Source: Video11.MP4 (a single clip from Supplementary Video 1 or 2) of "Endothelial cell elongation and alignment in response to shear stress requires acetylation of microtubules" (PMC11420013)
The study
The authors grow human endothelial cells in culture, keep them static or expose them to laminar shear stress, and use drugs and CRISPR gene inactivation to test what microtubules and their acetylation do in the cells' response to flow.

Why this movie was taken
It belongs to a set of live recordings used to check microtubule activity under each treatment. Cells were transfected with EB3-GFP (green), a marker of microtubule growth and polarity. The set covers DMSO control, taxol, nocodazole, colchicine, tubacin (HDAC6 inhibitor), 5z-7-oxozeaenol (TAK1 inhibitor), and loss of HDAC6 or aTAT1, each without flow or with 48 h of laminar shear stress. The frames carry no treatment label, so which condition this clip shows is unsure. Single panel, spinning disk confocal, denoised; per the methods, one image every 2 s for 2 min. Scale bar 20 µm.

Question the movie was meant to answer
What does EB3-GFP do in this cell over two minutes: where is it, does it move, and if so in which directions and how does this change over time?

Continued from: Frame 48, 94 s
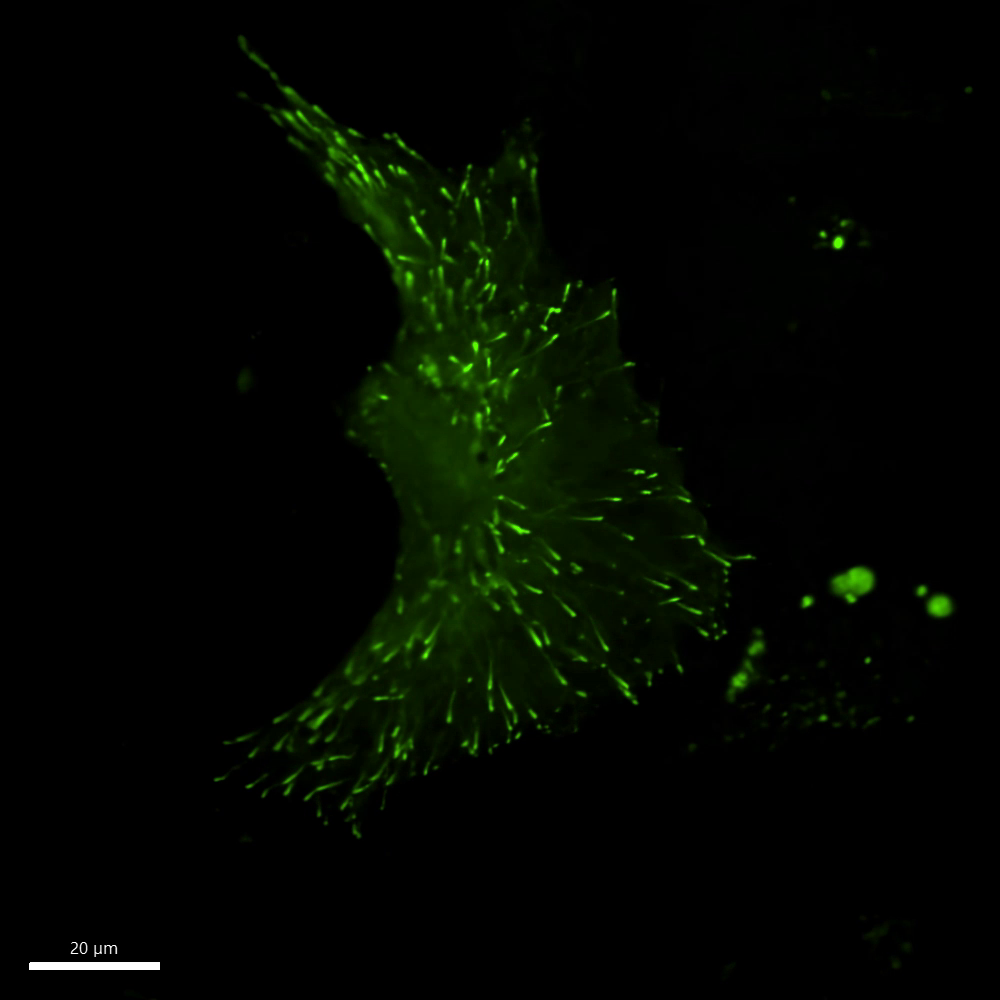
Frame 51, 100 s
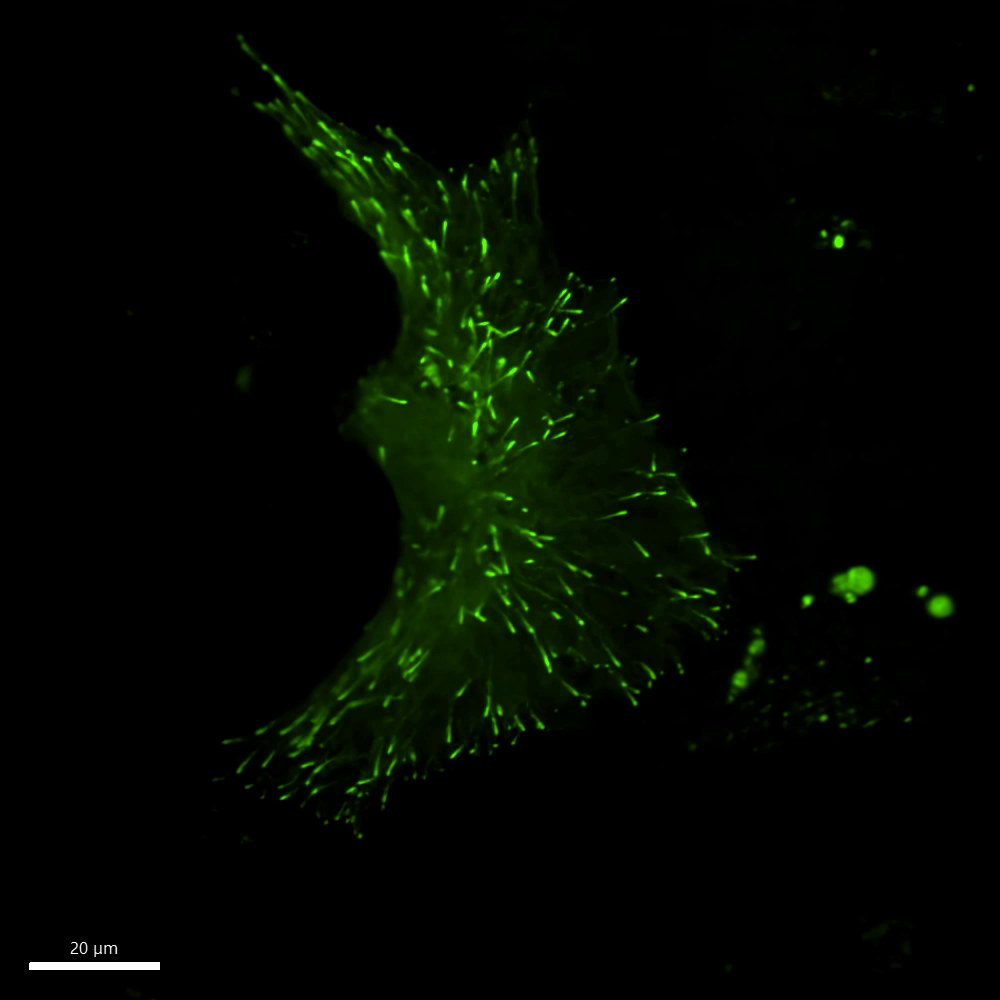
The microtubule array keeps growing outward, typically at 0.4–0.5 µm/s, but one end now grows inward from the concave margin. There, a short comet lengthens over 6 s and advances about 3 µm over the nuclear region, bright head toward the cell interior. That microtubule probably curves back at the edge or starts from a non-centrosomal site, so reverse growth is not confined to the convex side of the nucleus.

At the upper convex corner, the EB3 of one end shrinks to a spot within about 2 s, then a neighbouring end grows to the edge close by. This supports successive arrivals for at least some of the persistent edge signal. EB3 dims at the small corner below, again fitting pausing or catastrophe.

In the upper arm, the comet-poor stretch seen at 94 s refills, so any gap in supply there is brief. Beside the focus, the fan spreads farther while short comets reappear behind it, fitting continuing nucleation or rescue.

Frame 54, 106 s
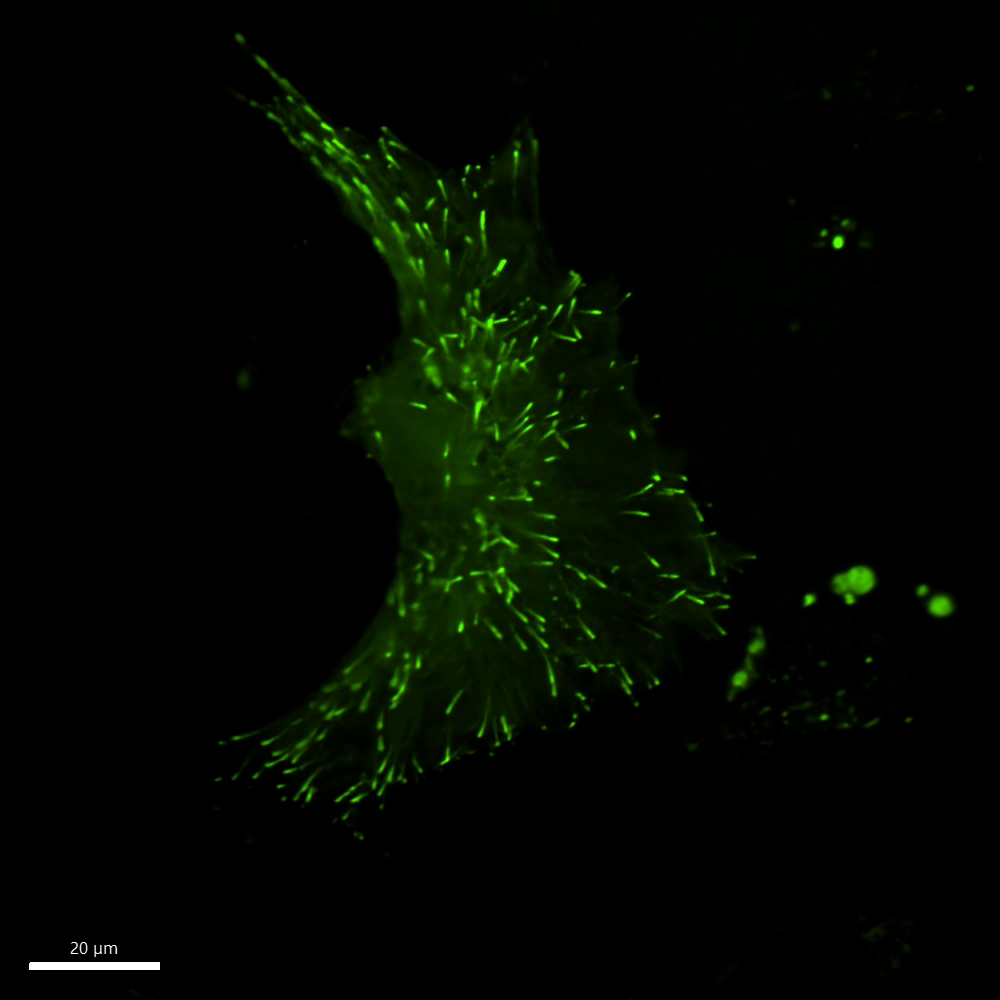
The microtubule array keeps growing outward at about 0.5 µm/s, and the inward end from the concave margin proves to be growing steadily too. It gains about 3 µm over the nuclear region; its comet then shortens, so its cap is shrinking or the end is tilting out of focus. Nearer the focus, another end runs 4–5 µm along the nuclear region toward the upper arm, while a spot ahead of it appears to extend the opposite way, fitting mixed polarity there.

Beside the upper nuclear margin, scattered comets give way to a compact, near-parallel group heading toward the upper convex side, probably a local burst of nucleation or rescue, or ends converging on one path.

On the convex edge, two ends slide 2–3 µm one behind the other toward the sharp corner, perhaps sharing a guide. Higher up, an end that had reached the margin barely advances and fades within about 6 s, while a pair converges on the upper corner and compacts into a bright spot, again fitting stalling.

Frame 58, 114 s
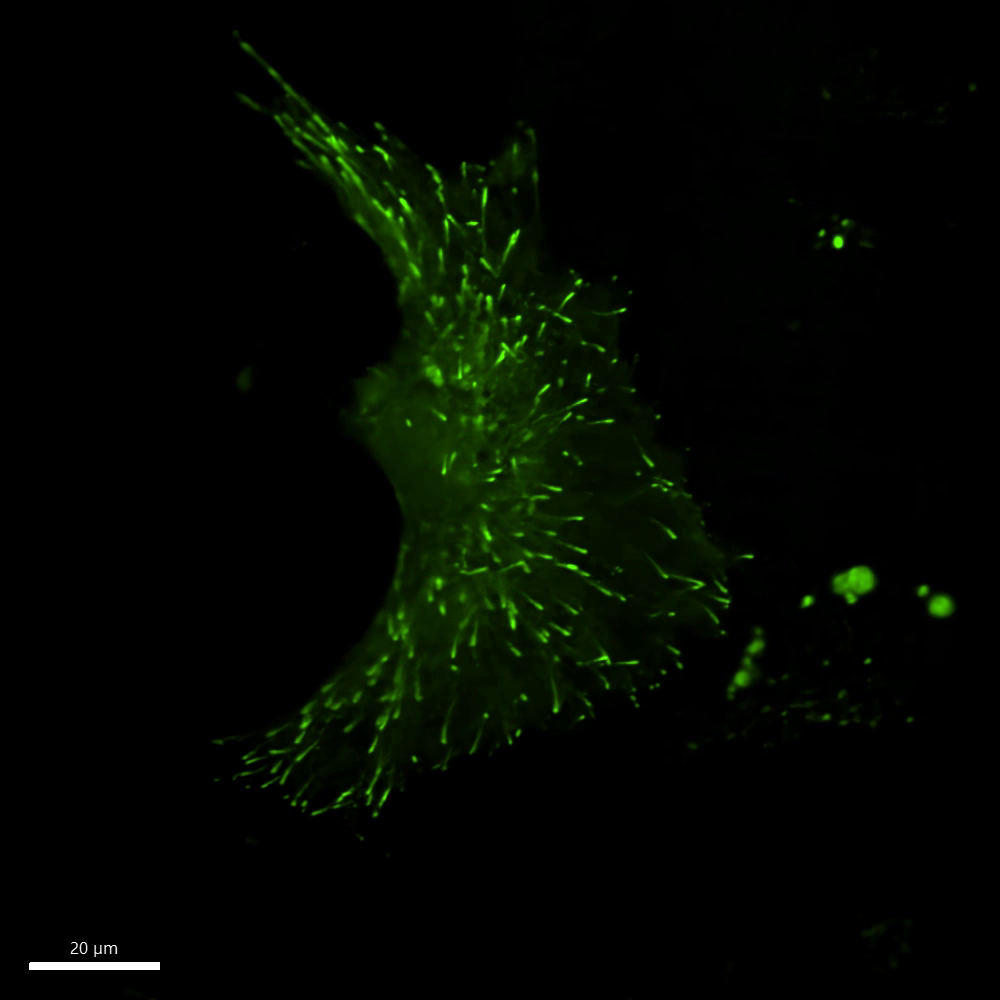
The microtubule array is still growing outward, typically at 0.4–0.5 µm/s. The two opposing ends near the focus meet by about 112 s, lie side by side and pass, which confirms mixed polarity there without mutual arrest. The inward end from the concave margin gains about 3.5 µm over the nuclear region. Its comet lengthens again before dimming, so its shortening at 106 s was not a lasting stop and probably reflected tilt or a brief pause.

On the convex side, one end advances about 5 µm while its path bends to run nearly parallel to the edge, perhaps guided by an existing microtubule. The pair sliding along the edge loses most of its EB3 by 112–114 s, fitting pause or catastrophe. EB3 at the sharp corner's tip fades and then returns, so part of that persistent signal comes from replacement. Higher up, an end grows at normal speed until about 110 s, then slows at the edge, again fitting contact-dependent stalling. In the upper arm, EB3 reappears in the shorter prong.

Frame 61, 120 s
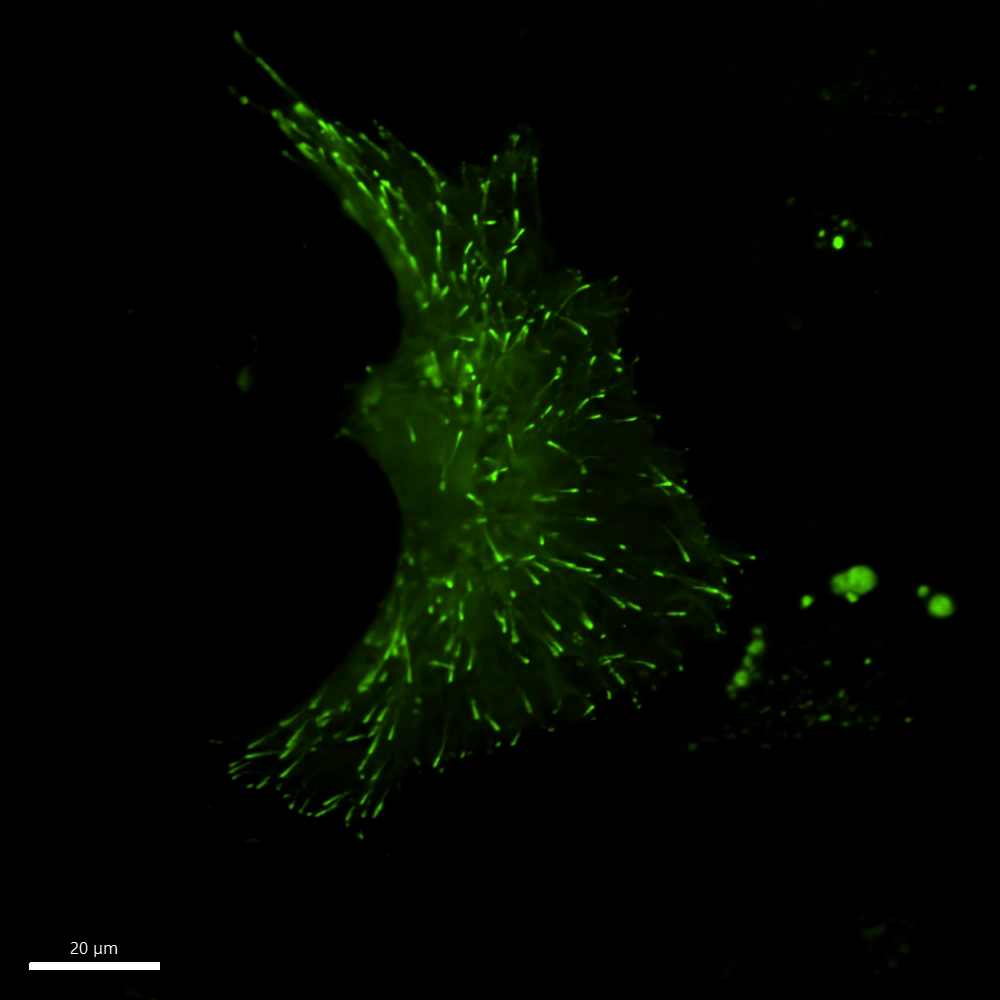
The microtubule array ends the two minutes still growing outward, at about 0.4–0.6 µm/s, with no cell-wide slowing, reversal or loss of growing ends. The two opposing ends that met near the focus now separate, gaining roughly 2–3 µm each in opposite directions, so both kept polymerizing after passing. Near the focus, a short comet lengthens and covers about 4 µm toward the convex side, and over the nuclear region a spot becomes an elongated comet.

At the upper convex edge, an arriving comet shrinks to a faint spot, fitting a pause or catastrophe, while two ends just inside diverge and keep growing. The end that had bent parallel to the edge adds about 4 µm toward the sharp corner, where another end creeps up behind a lingering tip spot, consistent with crowding or replacement.

Overall, growth looks steady and dynamic, mostly outward with a reverse minority, and stopping is mainly local at the margin. In this static cell, TAK1 inhibition therefore leaves plus-end growth active; whether it changed acetylation or microtubule stability is invisible to EB3.

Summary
This endothelial cell keeps a mostly radial microtubule array in which many plus ends grow at once. EB3-GFP binds the fresh cap of a growing end and leaves when growth stops, so each comet reports polymerization. The study's compiled Supplementary Video 2 shows this same recording as a static cell given 5z-7-oxozeaenol, which inhibits TAK1, an activator of the tubulin acetyltransferase αTAT1 (PMC5923212). From 0 to 120 s most comets moved outward, from beside the nuclear region to the convex margin and into both arms. Moving ends had a median speed near 0.47 µm/s, half of them between about 0.34 and 0.54, with no cell-wide slowing. The cell's area stayed within about 1%, so this growth reflects renewal of the network rather than visible spreading.

Comet paths on the convex side converge on a zone several micrometres wide beside the nuclear region, probably around the centrosome, but no fixed bright centrosome stands out: the bright spot seen at 0 s moves away. Comet clusters appeared there and fanned out (30–36, 42–48, 74–82 and 84–94 s), fitting local nucleation, rescue or crowding. At the margin, ends stalled, lost EB3 or slid along the edge. A few per cent of tracked ends grew inward (42–76 and 94–120 s), and opposing ends passed without stopping (about 110–120 s). Comet number stayed near 250–330, so new starts or rescues probably offset losses.

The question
EB3-GFP sits in comets throughout the cytoplasm, over a dim pool that is probably unbound. Comets are sparse over the probable nuclear region. They move along their long axes, mostly outward, and a few go inward or along the edge. Speed and outward bias stay steady over two minutes, while individual comets appear and fade within seconds. The movie answers this clearly for location, motion and overall direction: 0–30 s establishes outward growth, 42–76 and 94–120 s show reverse growth, and 54–88 s shows stalling at the edge. It answers only partly for nucleation, catastrophe and vertical paths, because unlabelled lattice is invisible. Under the same analysis, the study's static control recording gives a median near 0.41 µm/s, so this cell shows no sign that TAK1 inhibition suppresses growth. One recording per condition cannot show a difference, and acetylation is not reported here.

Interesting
1. The outcome at the margin seems to depend on approach angle and site: head-on ends often stall, oblique ends slide, and EB3 lingers at sharp corners. This could reflect cortical capture near adhesions. Stalling is clear, but the mechanism is a guess. Test: image EB3 with paxillin and CLASP, score angle and dwell time, then deplete CLASP.

2. Reverse growth recurs along the nuclear margin and from the concave edge. These microtubules may start at the Golgi or bend back. The direction is clear; the origin is uncertain. Test: label tubulin, centrosome and Golgi, then watch regrowth after nocodazole washout, with and without AKAP450.

3. Comets near the focus sometimes appear in clusters, but comet starts there are not clearly burstier in time than in other parts of the cell, so chance crowding may explain them. Confidence in true bursts is low. Test: faster volumetric imaging with γ-tubulin and lattice labels, and comparison of many cells with a random-start model.

